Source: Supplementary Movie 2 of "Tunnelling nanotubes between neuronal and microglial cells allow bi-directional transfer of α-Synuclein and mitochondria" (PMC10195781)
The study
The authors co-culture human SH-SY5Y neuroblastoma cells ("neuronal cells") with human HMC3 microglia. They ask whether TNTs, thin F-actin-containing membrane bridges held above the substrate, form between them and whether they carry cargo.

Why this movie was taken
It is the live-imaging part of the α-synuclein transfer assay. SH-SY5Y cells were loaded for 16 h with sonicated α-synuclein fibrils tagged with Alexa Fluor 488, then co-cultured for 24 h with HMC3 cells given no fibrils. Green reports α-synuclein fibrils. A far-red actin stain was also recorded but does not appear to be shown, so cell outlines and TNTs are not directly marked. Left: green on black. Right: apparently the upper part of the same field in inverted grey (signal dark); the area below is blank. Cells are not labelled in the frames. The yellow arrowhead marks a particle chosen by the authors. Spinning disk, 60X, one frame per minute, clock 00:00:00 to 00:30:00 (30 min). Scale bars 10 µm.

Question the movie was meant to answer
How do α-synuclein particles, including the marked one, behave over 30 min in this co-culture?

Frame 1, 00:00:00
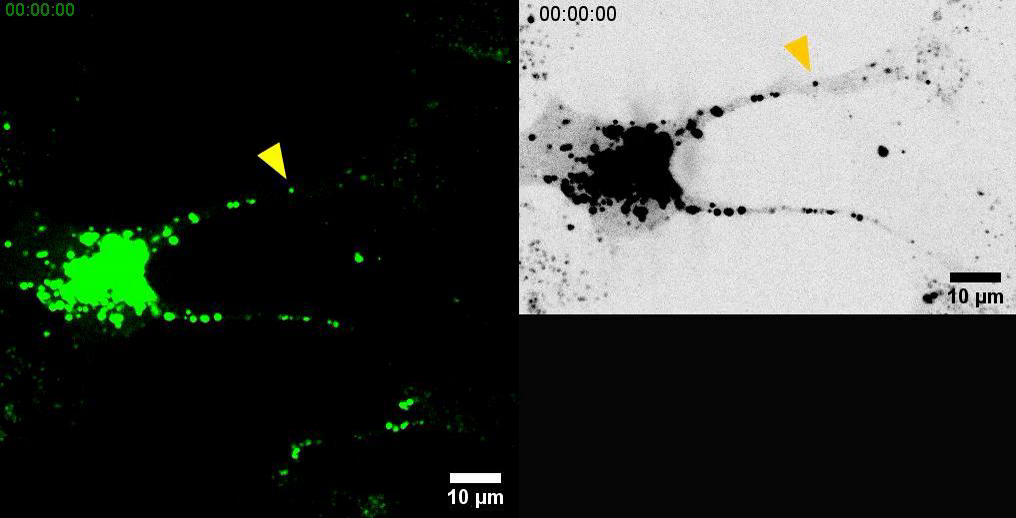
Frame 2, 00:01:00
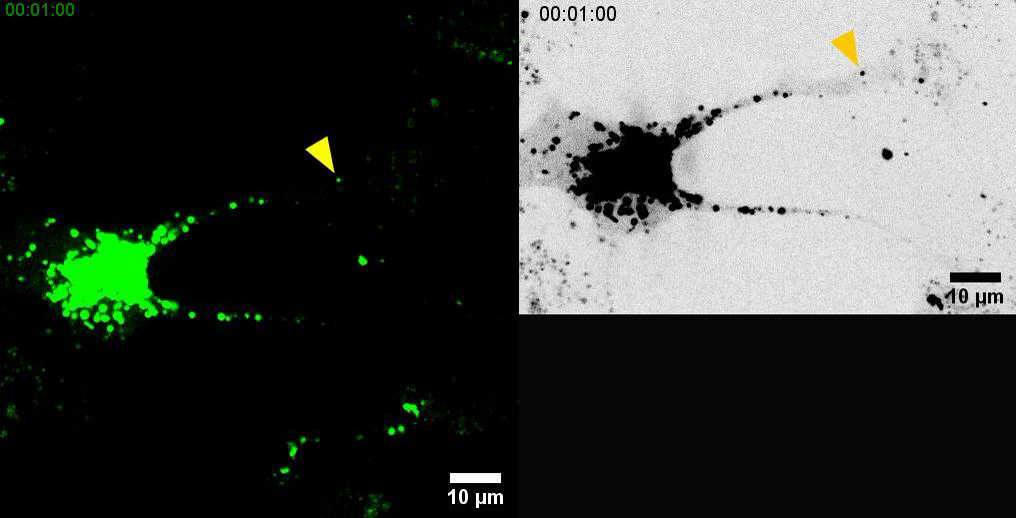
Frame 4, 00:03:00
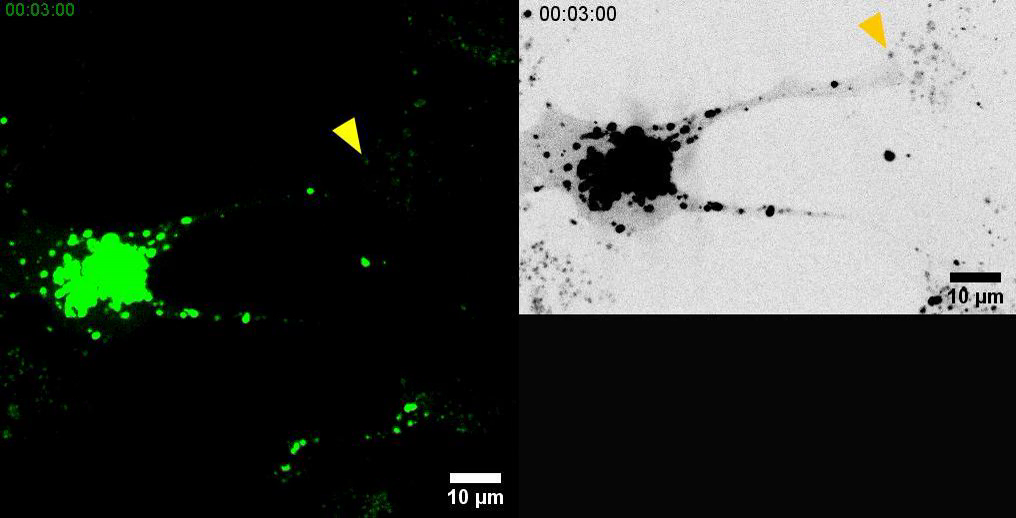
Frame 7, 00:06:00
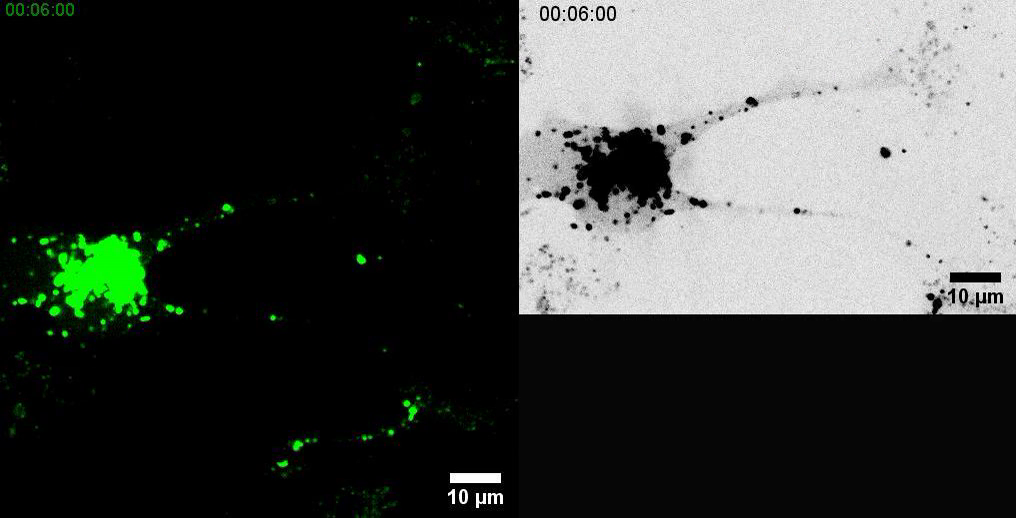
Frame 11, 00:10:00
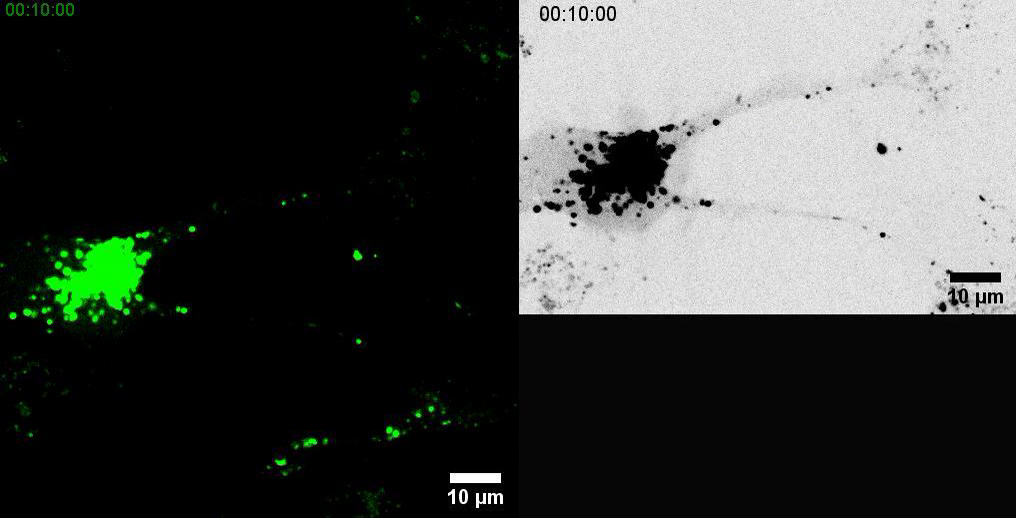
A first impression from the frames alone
The three arrowhead-marked runs fan out along different paths at the flared end. Frames: the first marked particle bends away from the process axis and lies about 5-8 µm to its outer side by 3-4 min; the second (15-16 min) takes an intermediate path; the third (22-25 min) stays close to the axis. Inference: a single thin TNT docking at one point should lead cargo to one place, whereas splayed paths would fit a spread process tip or growth-cone-like lamella with several microtubules, or branching contacts over a neighbour. This bears directly on whether the upper structure is a TNT. Arrowhead identity is uncertain at the last step of each run.

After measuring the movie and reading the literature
Marked particles enter a wide, closing cell tip
In one film, the bridge said to carry protein clumps to a microglial cell ends in a broad fan that narrows over time; one of three marked clumps veers off inside that fan, but the last step of all three marked journeys cannot be followed with certainty.

What would settle this cannot be run: the recorded actin channel is not shown, and there is no tubulin, recipient membrane or z-stack. Whether the upper structure is a tunnelling nanotube or a neurite is therefore untested. What follows concerns one process in one movie.

The authors present the film as α-synuclein moving from neuronal cell to microglia in a nanotube. The first reader saw three arrow-marked particles taking different paths at the far end.

One of the three clearly bends while still on the process. Run 1 rises from 4.2 to 6.3 µm above the stable lower edge at 2-3 min. Run 2 is at 3.1 µm at 15 min; run 3 at 0-1 µm at 23-25 min. Drift is not the cause: the distal puncta slide about 5 µm, mainly along the axis. Run 1's next point, 8.8 µm up, lies outside the visible process, so its widest excursion is not shown to be in the tip.

In three of three runs the last step is unsafe: a particle was already 2-7 px from the arrow's destination one frame earlier. In run 3 it is visible beside the marked particle for three frames. The arrows do not prove that a particle on the process later sits among the distal puncta.

The end also changes shape between runs. With bright puncta masked, faint haze continuous with the loaded cell shows a filled triangle until about 16 min, then a narrower band; half-width 4.3-4.5 µm becomes 2.4-2.5 µm. So part of the "fan" is one changing tip sampled at three times. The evidence is not uniform. Slightly farther out the half-width does not clearly narrow. Counts of all bright spots high in the end differ only after drift registration (9 of 23 early, 1 of 22 late), not in a fixed window (8 of 24 and 6 of 32, p=0.23).

The haze is 2-4 µm wide while bright spots measure 0.6-1.0 µm. The paper's microglial nanotubes are near 0.3-0.6 µm, and cryo-EM bundles reach 0.7 µm. A broad process with a flared, changing end fits a growth-cone-like neurite tip better than one thin bridge. That is inference; out-of-focus light, fine branches or an unseen nanotube beyond the tip remain possible.

The opened text and figures do not discuss this; Fig. S3, the stills of this movie, could not be opened. Movie 4, the only comparable film, shows no clear fan. A published protocol already warns that neurites resemble nanotubes. What is left is a caution about this movie's arrows and its wide, narrowing end.

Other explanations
1) Arrow identity swaps make part of the fan: 3 of 3 final steps are ambiguous; about 65% that at least one is a swap, most clearly run 3. Does not explain run 1 f3-f4, whose link has no other prior spot within 16 px. 
2) Drift or swinging of the process: unlikely as main cause. The lower edge is stable and drift of about 5 µm is mainly along the axis. 
3) Single thin TNT docking at one point: about 10%. Disfavoured by haze width and flare; untested without actin and z. A thin TNT leaving the tip across the gap, unseen in green, is also possible. 
4) Several thin TNTs or branches: about 10%. Haze fills the triangle smoothly, but strands may be unresolved; run 1's f5 point beyond the haze could fit a fine side branch. 
5) Spots in an overlapping neighbour: possible for all distal puncta and for run 1 at f5; not for run 1 at f3-f4 unless the neighbour overlaps the flare. 
6) Bleaching or focus change: part of the signal loss (axis falls about twofold), not the stronger wing loss or the narrower half-width at x=875-890.

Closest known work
Nearest opened: PMC12002979, a neuron-microglia TNT protocol. Same: it says loaded neurons show fluorescent particles in soma and neurites and that neurites can be hard to tell from TNTs; it tests height above substrate, actin and WGA. Left as new: only that this published movie shows a wide end that narrows, and that its arrow links are ambiguous. 
PMC10195781 (source, opened): same movie, read as TNT transfer. 
PMC6341166 (opened): CAD-cell TNT bundles average 305 nm (145-700 nm); SH-SY5Y TNTs are bundles of about 121 nm tubes with occasional single thick connections. The haze here is several-fold wider. 
PMC5222795 (opened): lysosomes and mitochondria move both ways in SH-SY5Y neurites; no α-Syn, no tip fan. 
PMC13121836 (opened): α-Syn handling and transfer in the same lines; no tip analysis in passages read. 
PMC5322400, PMC8527836: openings only. Cargo spreading in growth cones is established knowledge; searches gave no direct match.

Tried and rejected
Same-frame pair at f5, (899,41) and (895,85), 8.7 µm apart: dropped as evidence of two lanes in one tip, because the upper spot is outside the haze. 
Fixed-window count of high spots: negative (8/24 vs 6/32, p=0.23); a rank test on the same data gave p=0.0497, too weak to lean on. 
Simple 'distal drift explains the fan': rejected. 
Absolute-threshold widths: unstable, replaced by puncta-masked half-maximum. 
First spot-width control failed by an indexing error; redone. 
Chance control for swaps: 45% of 40 bright distal spots have a bright neighbour within 7.5 px in the preceding frame, against 6% at random points; spots persist, so a prior neighbour is a serious warning, not proof. 
Movie 4 fan: none clear.

